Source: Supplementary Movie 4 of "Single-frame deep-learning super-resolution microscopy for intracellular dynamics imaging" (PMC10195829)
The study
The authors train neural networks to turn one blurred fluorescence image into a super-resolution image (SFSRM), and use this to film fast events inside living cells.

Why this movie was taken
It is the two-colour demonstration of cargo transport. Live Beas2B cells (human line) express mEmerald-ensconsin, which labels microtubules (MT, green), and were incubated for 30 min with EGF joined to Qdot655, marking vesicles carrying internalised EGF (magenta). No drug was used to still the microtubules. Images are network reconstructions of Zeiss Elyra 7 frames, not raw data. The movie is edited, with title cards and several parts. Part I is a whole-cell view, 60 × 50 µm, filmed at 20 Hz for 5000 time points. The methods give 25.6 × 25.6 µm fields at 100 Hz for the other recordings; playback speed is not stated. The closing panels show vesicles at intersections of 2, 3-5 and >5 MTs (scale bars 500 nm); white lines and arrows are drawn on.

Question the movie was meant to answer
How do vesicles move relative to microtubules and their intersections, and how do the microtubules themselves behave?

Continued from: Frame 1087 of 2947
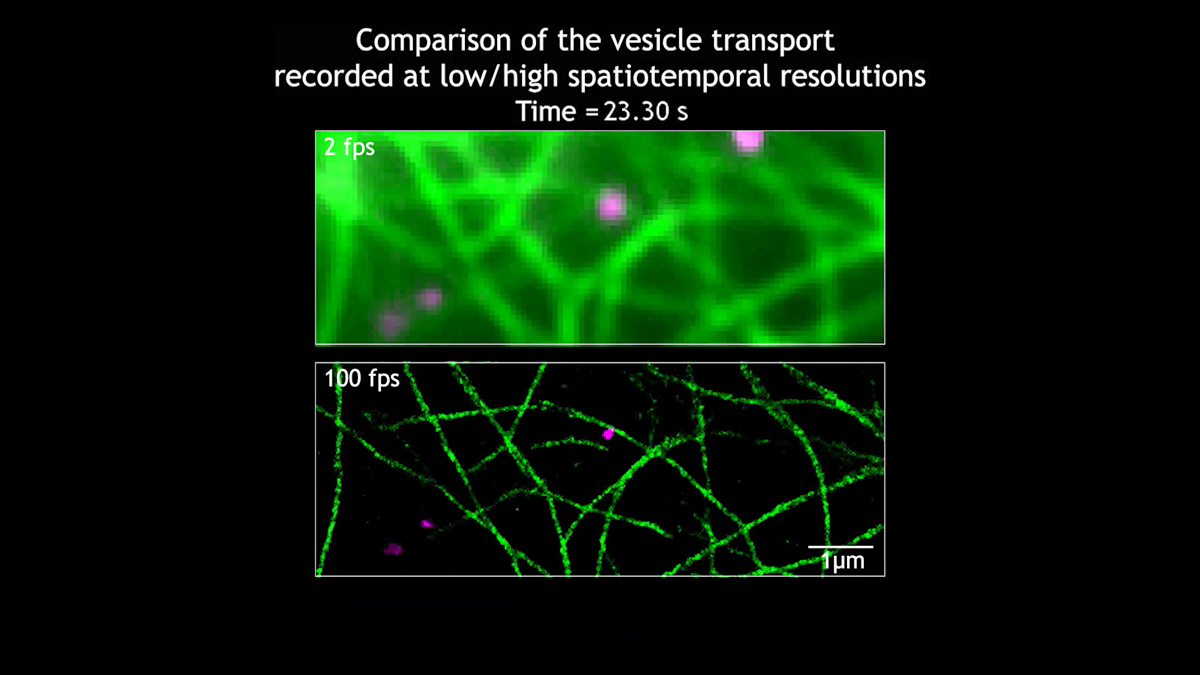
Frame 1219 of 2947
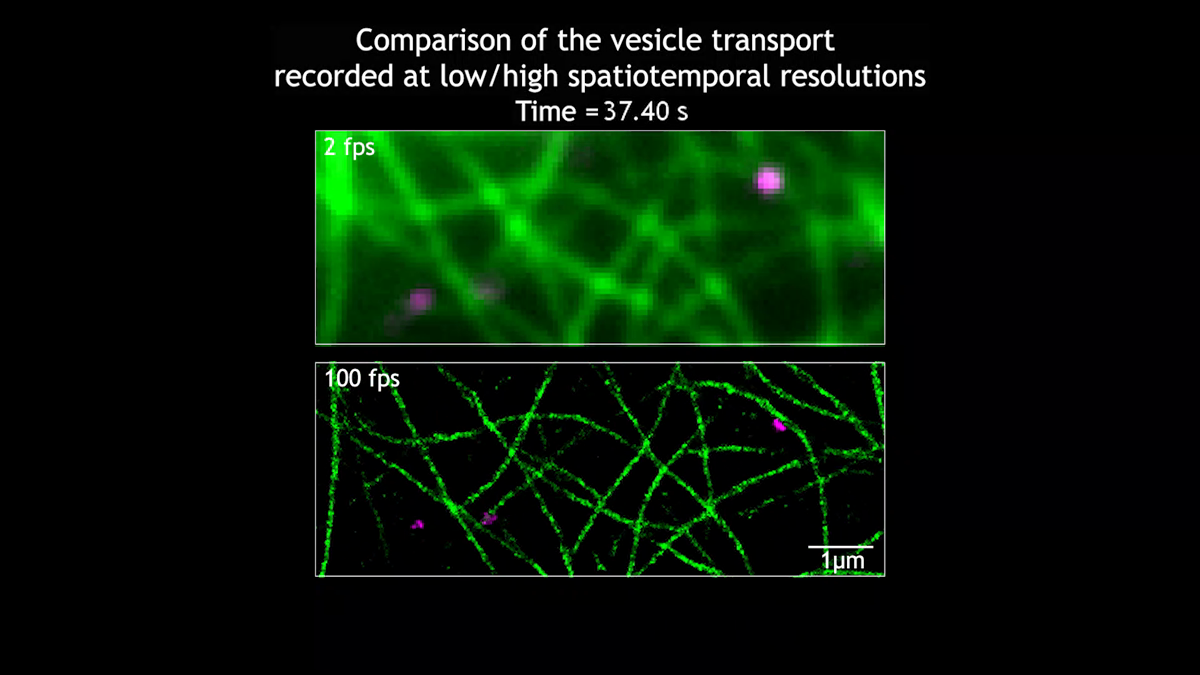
The bright EGF cargo keeps travelling but pauses where tracks meet, as a motor-driven endosome would if crossing filaments held it or offered a second track. It moves about 1 µm toward the gap pair from 23.3 to 28.0 s, shifts only 0.1 µm in the next 2 s beside a diagonal microtubule near a junction, then crosses to the far side at about 0.2 µm/s. Its stretched outline during the pause could be motor tension, or two overlapping vesicles. By 37.4 s it is dim, at the end of a short filament, so it may be leaving focus or blinking.

A second vesicle appears near the upper margin and moves about 0.75 µm along a curved microtubule in the last 2.6 s. At 37.4 s its 2 fps image lags the 100 fps position by roughly 0.25 µm, so slow sampling would miss brief steps and pauses.

The brighter gap spot stays within about 0.1 µm while its partner flickers, which still favours tethering.

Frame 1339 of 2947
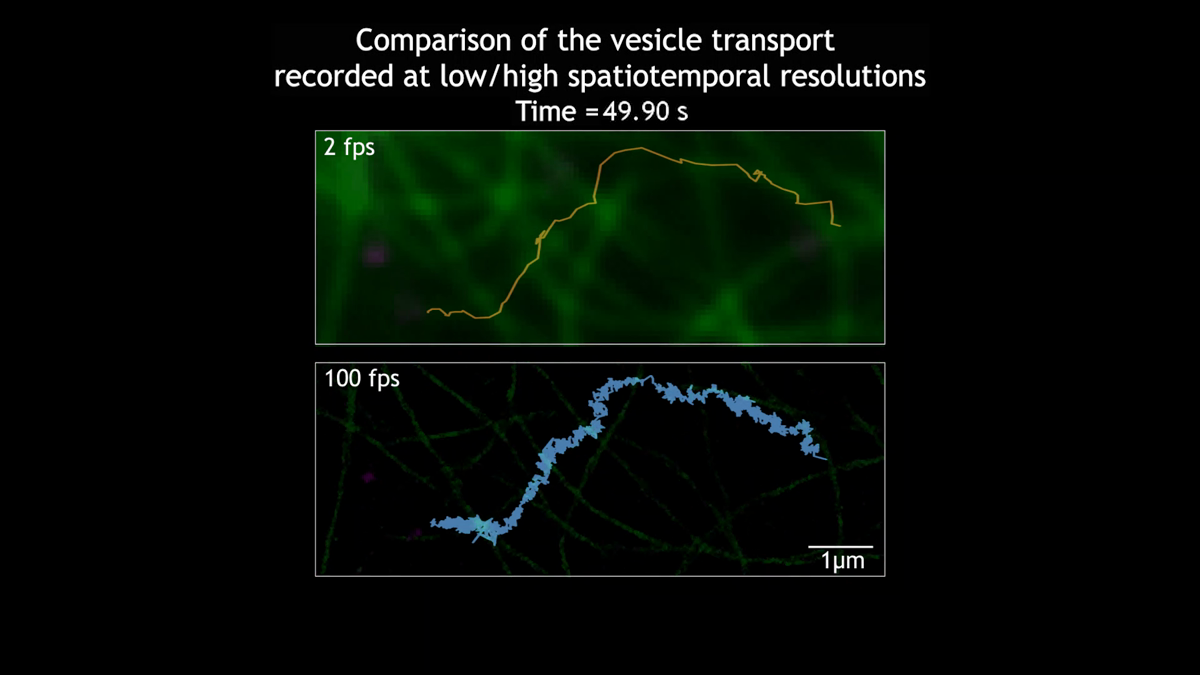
The bright EGF cargo completes its run by reaching the vesicle in the gap. It is still dim at 39.4 s, brightens at 41.5 s, and the two have run together at 43.6 s, so its earlier dimming did not end the journey. Fusion is not shown: by 49.9 s one spot lies about 1 µm from the gap site, and either vesicle could have left.

The drawn trajectory fits this cargo's route: about 8 µm in just over 40 s, near 0.2 µm/s, slow on average for motors because pauses interrupt it. At 100 fps the path gains knots and a roughly 0.2 µm wide jitter that 2 fps smooths away. Brief motor steps, tethered wobble and localisation error probably all contribute. The path overlies later, rearranged microtubules, so it cannot show which one carried each segment.

The second vesicle moves the opposite way along nearly the same corridor, about 1 µm from 37.4 to 39.4 s, then shuttles near the route's far end, if it is one vesicle. Opposing motors or antiparallel tracks could explain this.

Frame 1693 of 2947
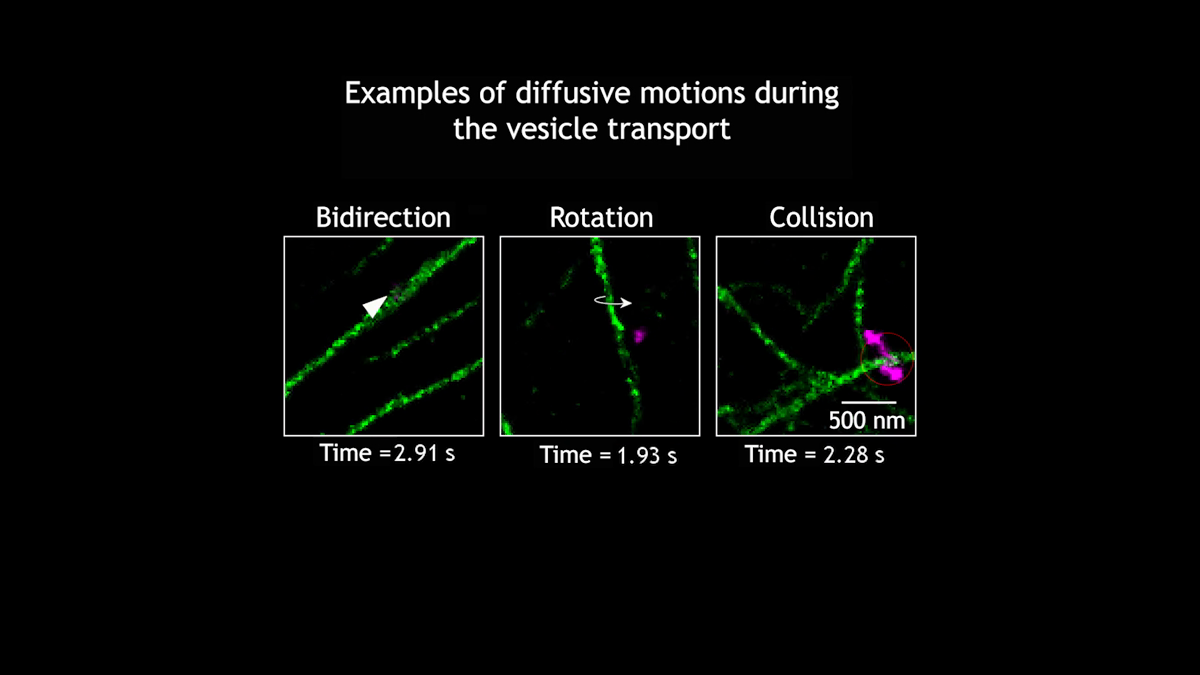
EGF vesicles mix short motor-like runs with reversals, sideways swings and repeated encounters, so "diffusive" here covers several processes on or near a track. In the bidirectional example, the vesicle slips back about 0.25 µm in the first 0.3 s, advances about 0.7 µm by 1.0 s, slips back 0.15-0.3 µm at least twice more, then gains about 0.5 µm by 2.9 s, where it is very dim. Opposed motors, or loosely bound motors sliding back, could do this.

In the rotation example, cargo crosses from one side of its microtubule to the other at least five times in 1.9 s, reaching 0.1-0.4 µm from it. It also shoots nearly 1 µm along the filament in 0.25 s. It probably swings on a flexible tether or briefly lets go; a full turn around the filament cannot be seen in this projection.

In the collision example, two vesicles, followed by the white and yellow circles, meet and separate repeatedly, at about 0.5, 0.9 and 2.3 s. At 2.28 s their signals form two lobes across a filament near a junction. Contact forces are not visible.

The bidirectional advance, near 1 µm/s, fits motors. The fastest excursion, near 4 µm/s, exceeds usual motor speeds, so thermal motion between attachments probably contributes.

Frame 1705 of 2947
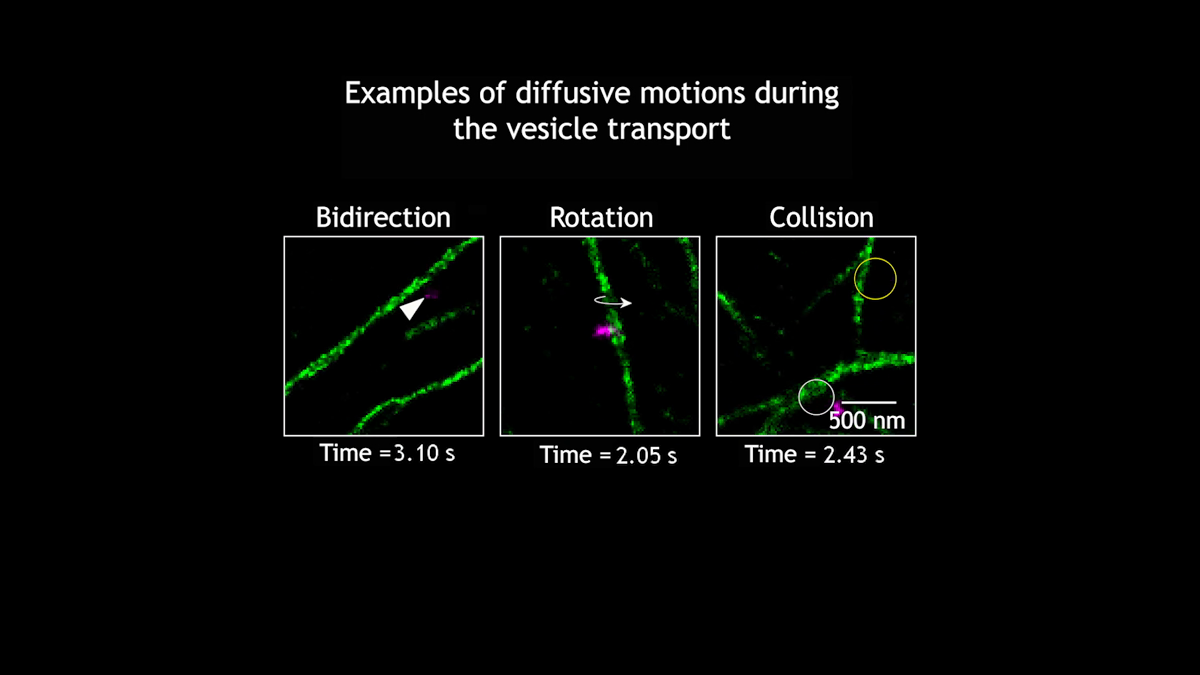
The two EGF vesicles separate again after their encounter near the junction, so touching has not joined them. By 2.38 s they lie about 0.9 µm apart, one above the bundle and one just below it. If identities hold, the lower one moved about 0.4 µm in 0.05 s, far faster than motors walk; recoil from a strained tether or a loose diffusive jump could explain this. Neither signal is reliable, since the upper one is missing at 2.33 and 2.43 s through blinking or focus loss.

In the rotation example, cargo passes once more, from about 0.15 µm on one side of its microtubule to about 0.1 µm on the other within 0.12 s, which strengthens the flexible-tether reading; whether it goes over or under stays hidden. The bidirectional vesicle moves about 0.3 µm along but slightly off its filament in 0.19 s, still very dim.

Thin filaments come and go within 0.05 s, too fast for microtubule growth, so this is reconstruction flicker.

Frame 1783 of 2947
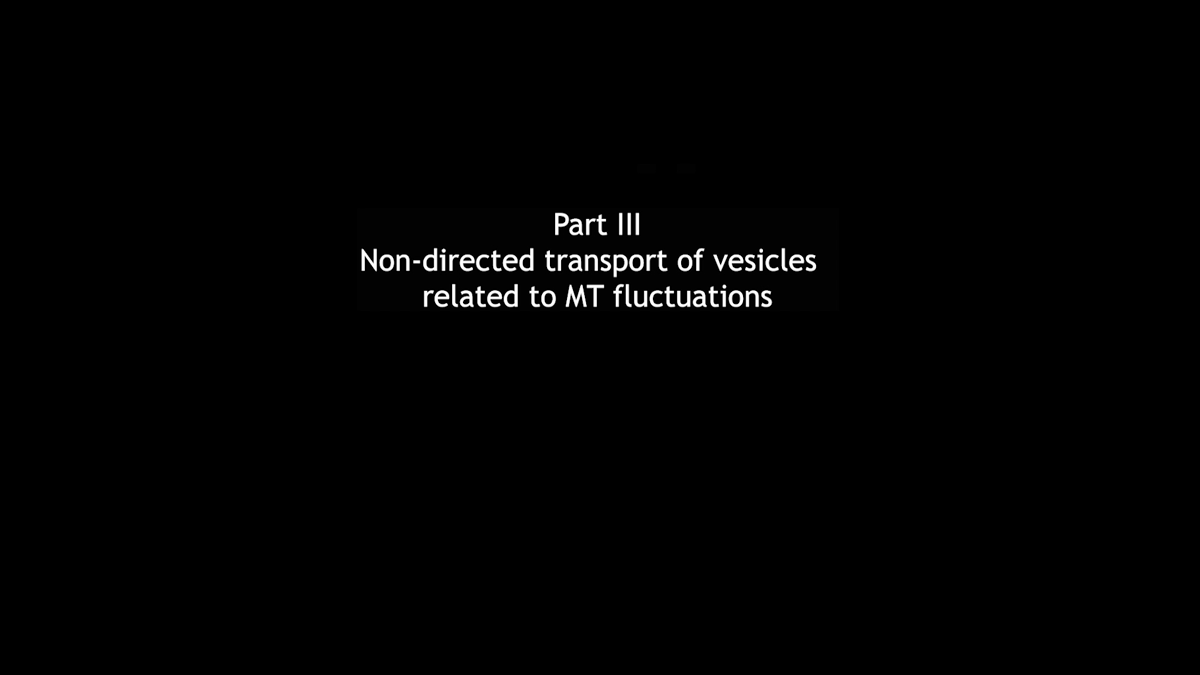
The question now turns to whether moving tracks carry EGF cargo, since an endosome attached to a bending or sliding microtubule would shift sideways without any motor stepping. In other cells, motors, actomyosin and thermal forces bend microtubules. Cargo and filament should then swing together, while a detached endosome should move independently. So far this is only the authors' title; no new cell is shown.

The examples ended on stills 0.01-0.02 s earlier than the last views. In the collision example, both vesicles are bright at 2.42 s, about 1.2 µm apart and one in each circle. By 2.43 s the upper one was missing and the lower one displaced by about 0.2 µm, so blinking or reconstruction error may account for part of the fast jump I attributed to recoil or diffusion. The bidirectional vesicle is brighter at 3.08 s in nearly the same place, so its dimming is also probably blinking.

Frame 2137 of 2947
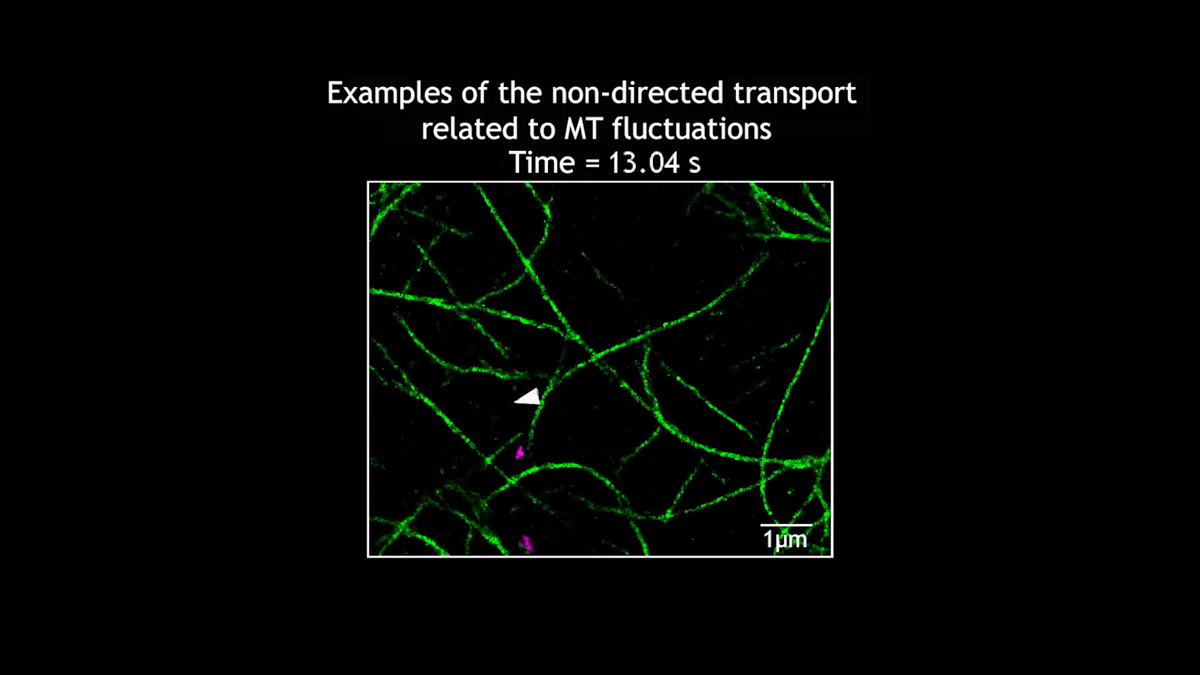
The arrowed EGF cargo crosses the open gap and then wanders, as an endosome loosely held among moving microtubules might. It covers about 3.9 µm in the first 3.1 s, an average of 1.3 µm/s, and reaches a hooked filament past the central crossing. For the next 10 s it stays within about 2.5 µm, turning sharply: down toward the lower bundle near 5 s, to the far side by 8 s, and back to the hook by about 10.4 s. Its steps are typically 0.45 µm, and up to 1 µm, every 0.2 s. The arrowhead points at a visible vesicle in most views, so one cargo is likely, although it is lost for stretches, for example near 6 and 10.7 s. In A549 cells, too, EGF-Qdot cargo moves mainly by sub-diffusion (PMC3447934).

The microtubules form two populations: a steady framework that holds its course for 13 s, and loose segments that bend, extend and withdraw within seconds. A thin filament reaches at least 1.5 µm across the gap by 3.24 s and is about 1 µm shorter at 5.72 s, too fast for usual growth, so sliding, swinging or entry into focus is likelier. The cargo lies no closer to visible filaments than chance would put it, so swinging with a track is not yet shown. Near the edge bundle, another vesicle travels about 2 µm one way in 8 s, so motor transport continues nearby.

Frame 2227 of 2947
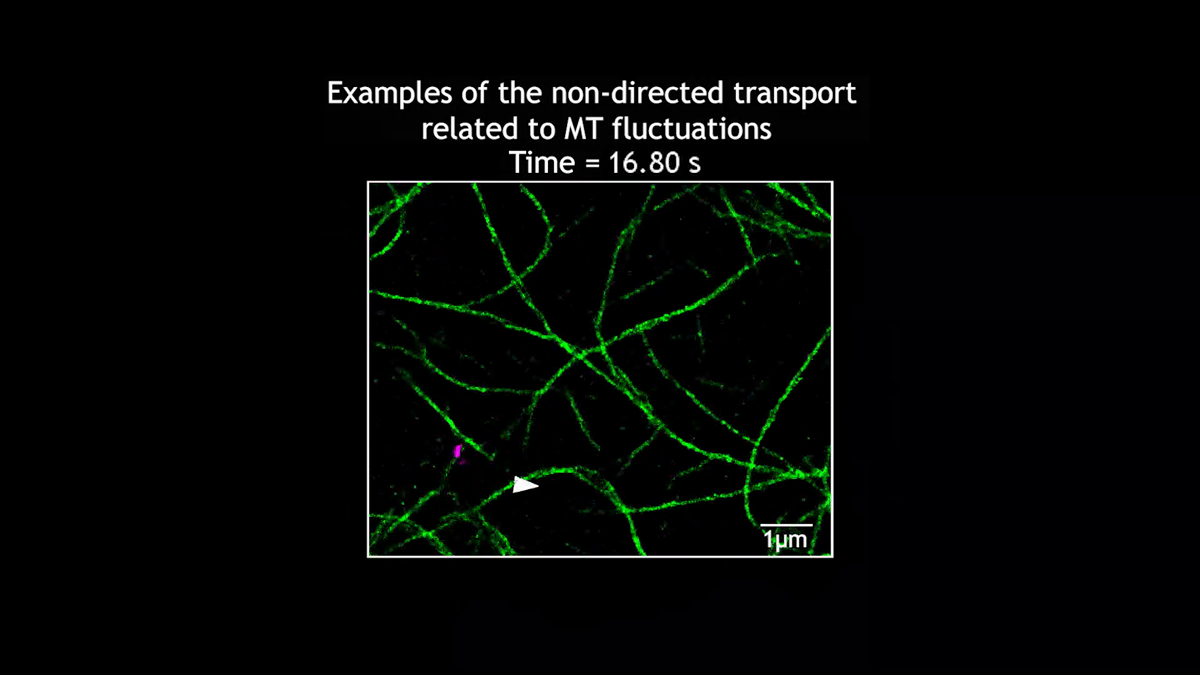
The arrowed EGF cargo leaves its confined area, crosses the gap again and partly returns, as a loosely held endosome would among moving microtubule ends. At 13.64 s it touches the arched microtubule, passes through positions along the gap at 14.1 and 14.5 s, and at 14.92 s lies 2.1 µm away on a thin filament branching from the diagonal. By 15.52 s a dim spot is back about 0.9 µm. The intermediate positions make one vesicle likely. Both legs average about 1.6 µm/s, fast for sustained motor travel, so a swinging filament may have carried it, though a quick motor run or loose diffusion remains possible.

The arch keeps its shape and place, so it did not carry the cargo. The thin filament changes course between views, and the hooked one reaches the arch and then shortens, so these loose segments are better candidates, although flicker affects them too.

After about 15.6 s no visible vesicle stays at the arrowhead, and at 16.80 s the nearest lies about 1.6 µm away, so the cargo has probably blinked off or left focus and its end point is unknown.

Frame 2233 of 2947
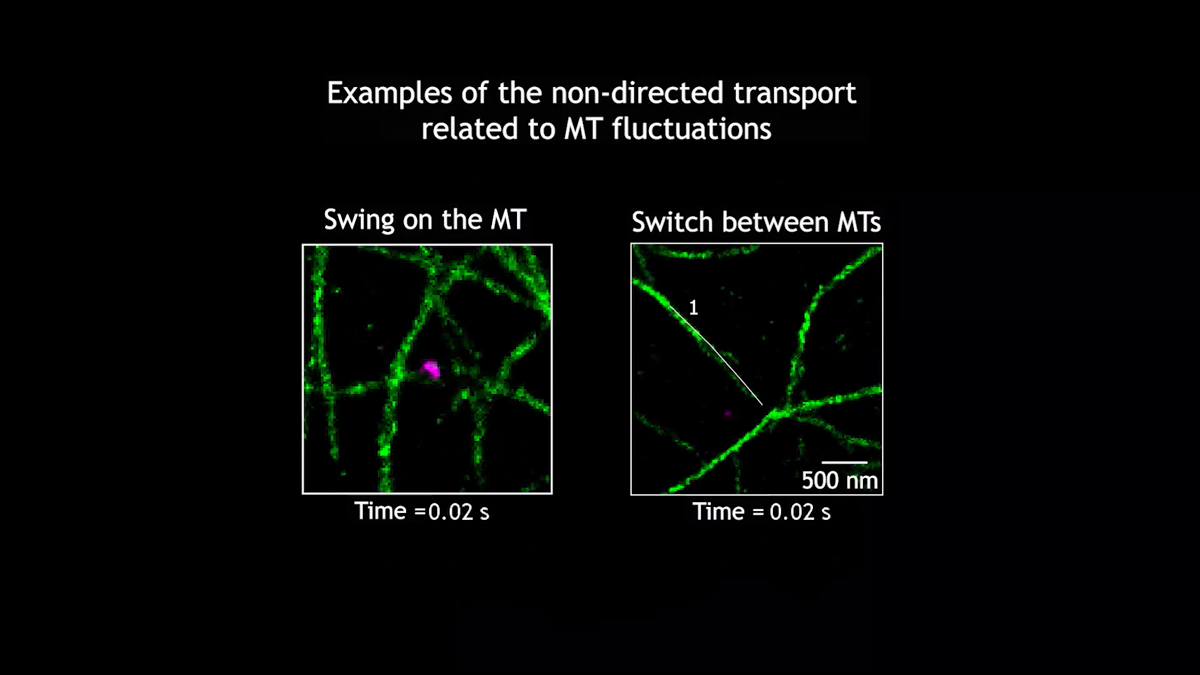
Two new EGF cargoes, in much smaller fields, test separate ways a moving microtubule could carry an endosome without motor stepping: swinging with its track, or being handed to another one. Both clocks read 0.02 s, so neither has been shown yet.

In the swing example, the vesicle sits about 0.4 µm from the thick microtubule (if the scale bar covers both panels), at the end of a faint stub continuing a thinner crossing filament. A short free end held only at the crossing could bend easily, so cargo attached there should move sideways with it; a flexible tether would let the cargo move alone.

In the switch example, microtubule 1 fades just before a junction, and its drawn line probably marks a starting position for comparison. The only candidate cargo is very dim, roughly 0.3 µm from both this filament and the one leading to the junction. It may be detached, blinking or out of focus, so its first track is uncertain.

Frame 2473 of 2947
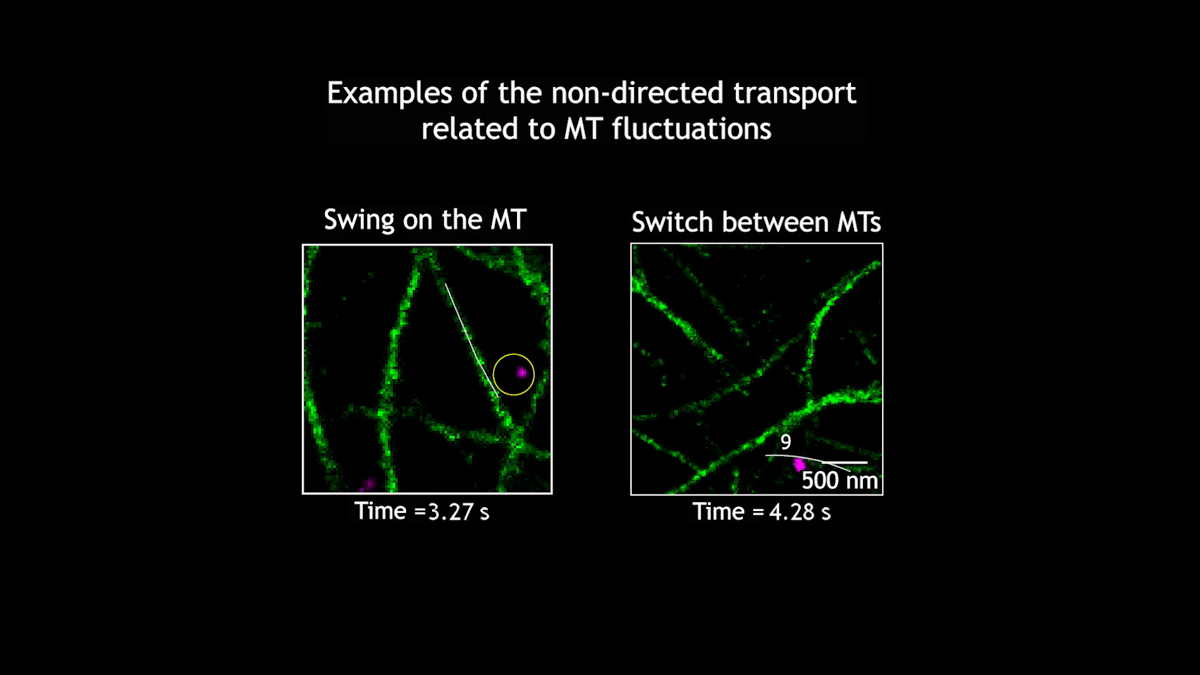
The EGF cargo in the swing example stays held beside a crossing, then moves sideways together with a neighbouring microtubule. It keeps within about 0.2 µm until 2.4 s, jumps about 0.3 µm at 2.5 s, and has moved about 0.9 µm by the end. From 2.78 to 3.29 s the lined filament is clearly visible and swings about 0.5 µm; the cargo moves about 0.4 µm the same way, keeping a nearly constant gap of 0.2-0.35 µm. That is what a carrying track would do, although the gap is wide for a single motor tether, so a loose link, or both being pushed by the same force, remains possible. By 3.35 s the filament swings back and the cargo does not, so they part. The stub I took for a free end was part of a continuous crossing filament.

In the switch example, the vesicle lies near line 2 at 0.58 s, on microtubule 1 at 1.4 s and on line 3 at 1.97 s. It passes just beyond the branching filament, is on or beside it at lines 4 and 5 (2.9-3.1 s), and is back toward the bundle at lines 6 and 7 (3.5-3.6 s). Repeated release and capture by short-lived tracks would explain this. The lines are therefore probably numbered successive tracks, rather than the starting reference I suggested. From about 3.7 s it is lost or confused with other spots, so lines 8 and 9 are not confirmed.

